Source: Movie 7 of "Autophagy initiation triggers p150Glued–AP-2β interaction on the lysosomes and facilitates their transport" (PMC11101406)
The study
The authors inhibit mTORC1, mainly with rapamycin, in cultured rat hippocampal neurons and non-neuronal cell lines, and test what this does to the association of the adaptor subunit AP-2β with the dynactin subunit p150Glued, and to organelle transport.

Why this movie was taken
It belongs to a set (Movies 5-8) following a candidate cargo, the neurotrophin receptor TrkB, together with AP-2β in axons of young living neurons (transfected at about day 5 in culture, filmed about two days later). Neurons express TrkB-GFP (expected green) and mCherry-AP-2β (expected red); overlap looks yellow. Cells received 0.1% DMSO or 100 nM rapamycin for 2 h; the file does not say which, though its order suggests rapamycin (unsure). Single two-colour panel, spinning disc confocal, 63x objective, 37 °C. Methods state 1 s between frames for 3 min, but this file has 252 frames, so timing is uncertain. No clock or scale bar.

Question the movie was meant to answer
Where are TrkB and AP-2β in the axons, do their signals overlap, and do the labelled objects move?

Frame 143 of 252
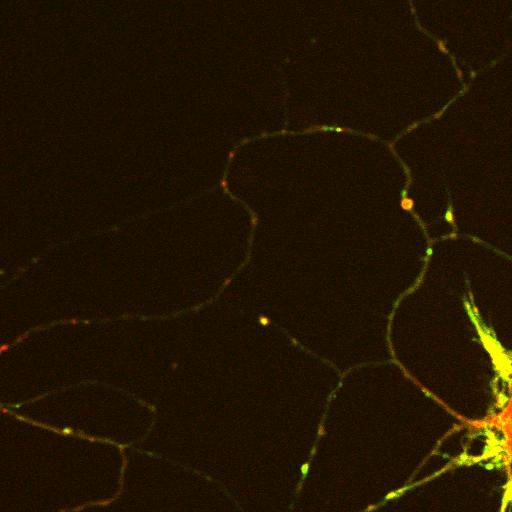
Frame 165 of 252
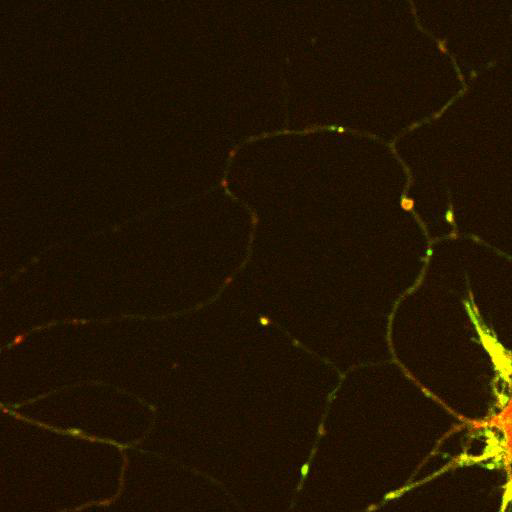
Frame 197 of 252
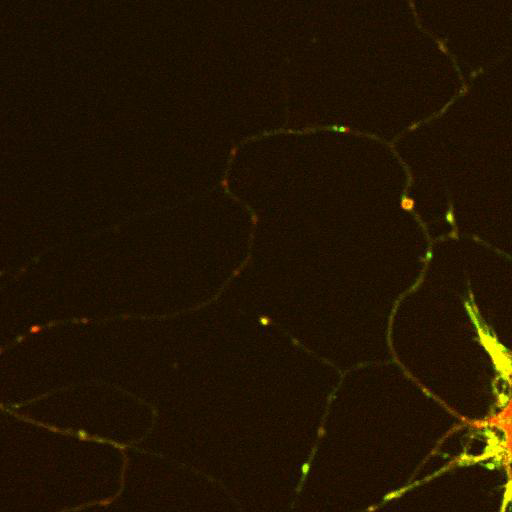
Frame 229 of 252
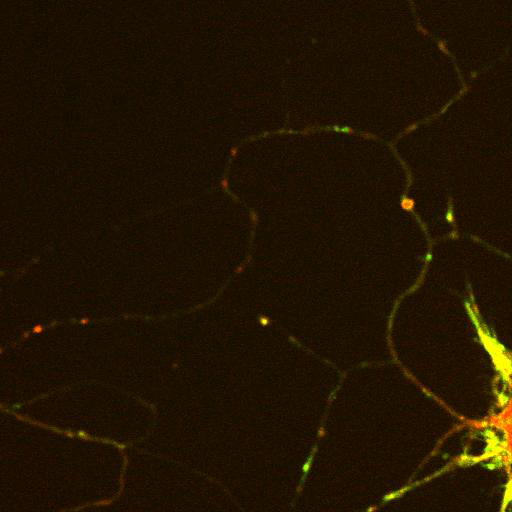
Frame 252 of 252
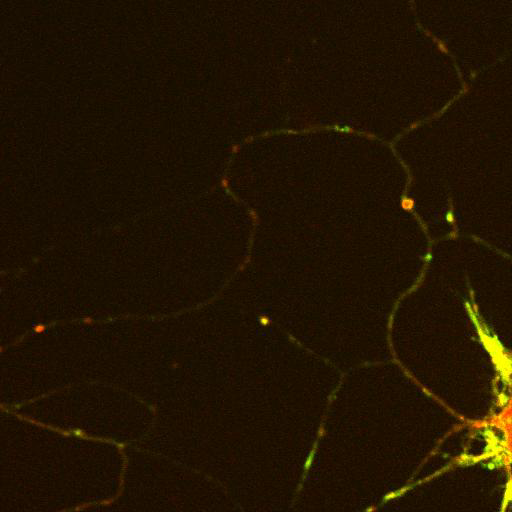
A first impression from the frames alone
A TrkB-rich carrier overtakes two AP-2β-rich structures in succession without taking them along. Seen: the carrier catches the stalled body, overlaps it, emerges on the soma side, then repeats this at the next AP-2β spot while both AP-2β structures gain little ground. This argues against a track-wide block and against this TrkB cargo and those AP-2β structures being obligate co-travellers. Known: axons contain several microtubules, and tethers or opposing motors can hold cargo. Inference: AP-2β-rich organelles may be selectively stalled while TrkB endosomes continue. If the cell received rapamycin, that would bear directly on the study's question, but treatment is unstated and there is no control.

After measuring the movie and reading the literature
A receptor carrier passes two slow AP-2 spots
In one axon of a rapamycin-treated neuron, a single TrkB-rich carrier moving toward the cell body reaches two slow AP-2β-rich structures and appears to move on without them, but it had just shared a short run with a third AP-2β spot, and one similar overtaking occurs in the vehicle-treated neuron.

TrkB receptors and the adaptor AP-2 are thought to ride together on dynein-driven organelles in axons. What could not be tested comes first: neither microtubules nor p150Glued are labelled, and there is one axon per condition. The cause of the overtaking, and any rapamycin effect, therefore remain untested.

The overtaking is seen. One carrier, in one axon of one cell, meets three AP-2β structures: two are passed, one moves with it briefly. Kymographs show a TrkB line merging with the large AP-2β body, a TrkB line leaving on its soma side, then the same at the next spot. MOESM8, the authors' straightened copy of this axon, shows it too but is not independent. TrkB in the body window goes 967, 1487, 1179; at the spot 499, 915, 369, while signal appears beyond. Body and spot gain about 4 pixels, the carrier about 85.

Some measurements go against a clean reading. The second spot brightens in both colours before the carrier arrives, and its AP-2β falls from 906 to 484 as the carrier leaves; the red that appears beyond is in bleed-through proportion. Body TrkB does not return fully to its earlier level, the body's AP-2β is clipped, and the carrier is unresolved inside it for about 15 frames. Fusion with budding of another vesicle stays possible.

Two facts narrow the first reader's interpretation. Just before, an AP-2β spot moves with the same carrier for about 10 pixels in frames 190-197 and is left behind, which partly meets the reader's own refutation test. And AP-2β-rich objects are not a stalled class: the body itself had just moved about 32 pixels, another moves about 50 in this axon, and others run in the DMSO axon.

Fig. S1F shows that this cell received rapamycin. In the one DMSO axon, one TrkB carrier reaches a stationary structure with both labels, waits about ten frames and continues, while that structure stays within 1.5 pixels. Overtaking is therefore not unique to rapamycin; rates cannot be compared.

The paper plots this event faintly in Fig. S1H but the passages read only count overlapping objects; Fig. 1 shows no TrkB. Bypassing stalled cargo is reviewed in PMC6823667, and most axonal AP-2 carriers were already known not to move. What is left as new is this pair and the brief shared run, once.

Ordinary independent transport past paused organelles is about 75% likely.

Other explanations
(a) Exchange: the carrier fuses with the body and another TrkB vesicle buds off, or leaves part of its TrkB (about 20%). For: the dwell, incomplete return of body TrkB, the body splitting and rejoining in frames 180-188, and AP-2β at the second spot falling 906 to 484 as the carrier leaves. Against: red beyond the spot rises only in bleed-through proportion, and gain then loss recurs at both structures. No test here separates it from passing.
(b) Selective stalling of AP-2β organelles by rapamycin (under 5%). For: the cell is rapamycin treated. Against: overtaking in 1 of 1 DMSO axon, mobile AP-2β-rich objects in both, and a non-significant difference in mobile p150Glued/AP-2β objects, n=15 cells per variant (Fig. 1E). One axon per condition cannot compare rates.
(c) Crossing branches or focal planes (under 3%). Against: one axon line in both files. Focus change: references x=197 and x=224 vary over frames 190-252 (266-344 before a last value of 226; 321-454), so part of the changes may be focus.
(d) Colour lag or bleed-through: rejected for the overtaking; red and green centres of the moving body differ by at most 2.3 px while carrier and AP-2β structures separate by tens of pixels. It does limit reading faint AP-2β on the carrier.

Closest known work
Nearest opened: PMC6823667 (by keyword), a review of axonal crowding. Stalled organelles can impede moving cargo, and motors let cargo bypass obstacles by switching protofilament or microtubule. Same: a moving cargo gets past a stalled one after a pause. Left as new: only the identity of the pair (TrkB carrier, AP-2β-rich organelle) and the brief shared run, each in one axon.
PMC5385568 (by keyword): AP-2 carries TrkB autophagosomes retrogradely; 21.6% of AP-2µ carriers moved retrogradely and 7.7% anterogradely, over 80% of stationary AP-2 puncta sit at synapses, and TrkB still moves in AP-2µ knockout (0.25 against 0.39 µm/s). Differs: no overtaking found in the passages read.
PMC10645962 (by keyword): unlabelled cargos meet blocked roads and jams in cells and get round them, including by tandem or collective movement. Differs: not axonal TrkB or AP-2.
PMC6884526 (by keyword): TrkB/SIPA1L2 amphisomes dwell at boutons. PMC4735336 (by keyword): stop-and-go NGF vesicles. PMC9008462: no match for overtaking terms.

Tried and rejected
Duplicate or spliced frames: none. Drift: small next to the carrier's path. Compression: the event is in two files, but MOESM8 also carries an 8-px block grid and comes from the same recording, so it is not independent. First crops (y>330) missed the event. Null check of the rise and fall in other windows: the body is the largest in absolute units, but not in relative units. The red object at x=94 in MOESM6 lies about 7 px off the axon and was not used. AP-2β loss from the body: untestable, clipped. AP-2β loss from the second spot: seen, cause unresolved. Literature searches returned no paper on one axonal endosome overtaking another; open-access titles and abstracts only.

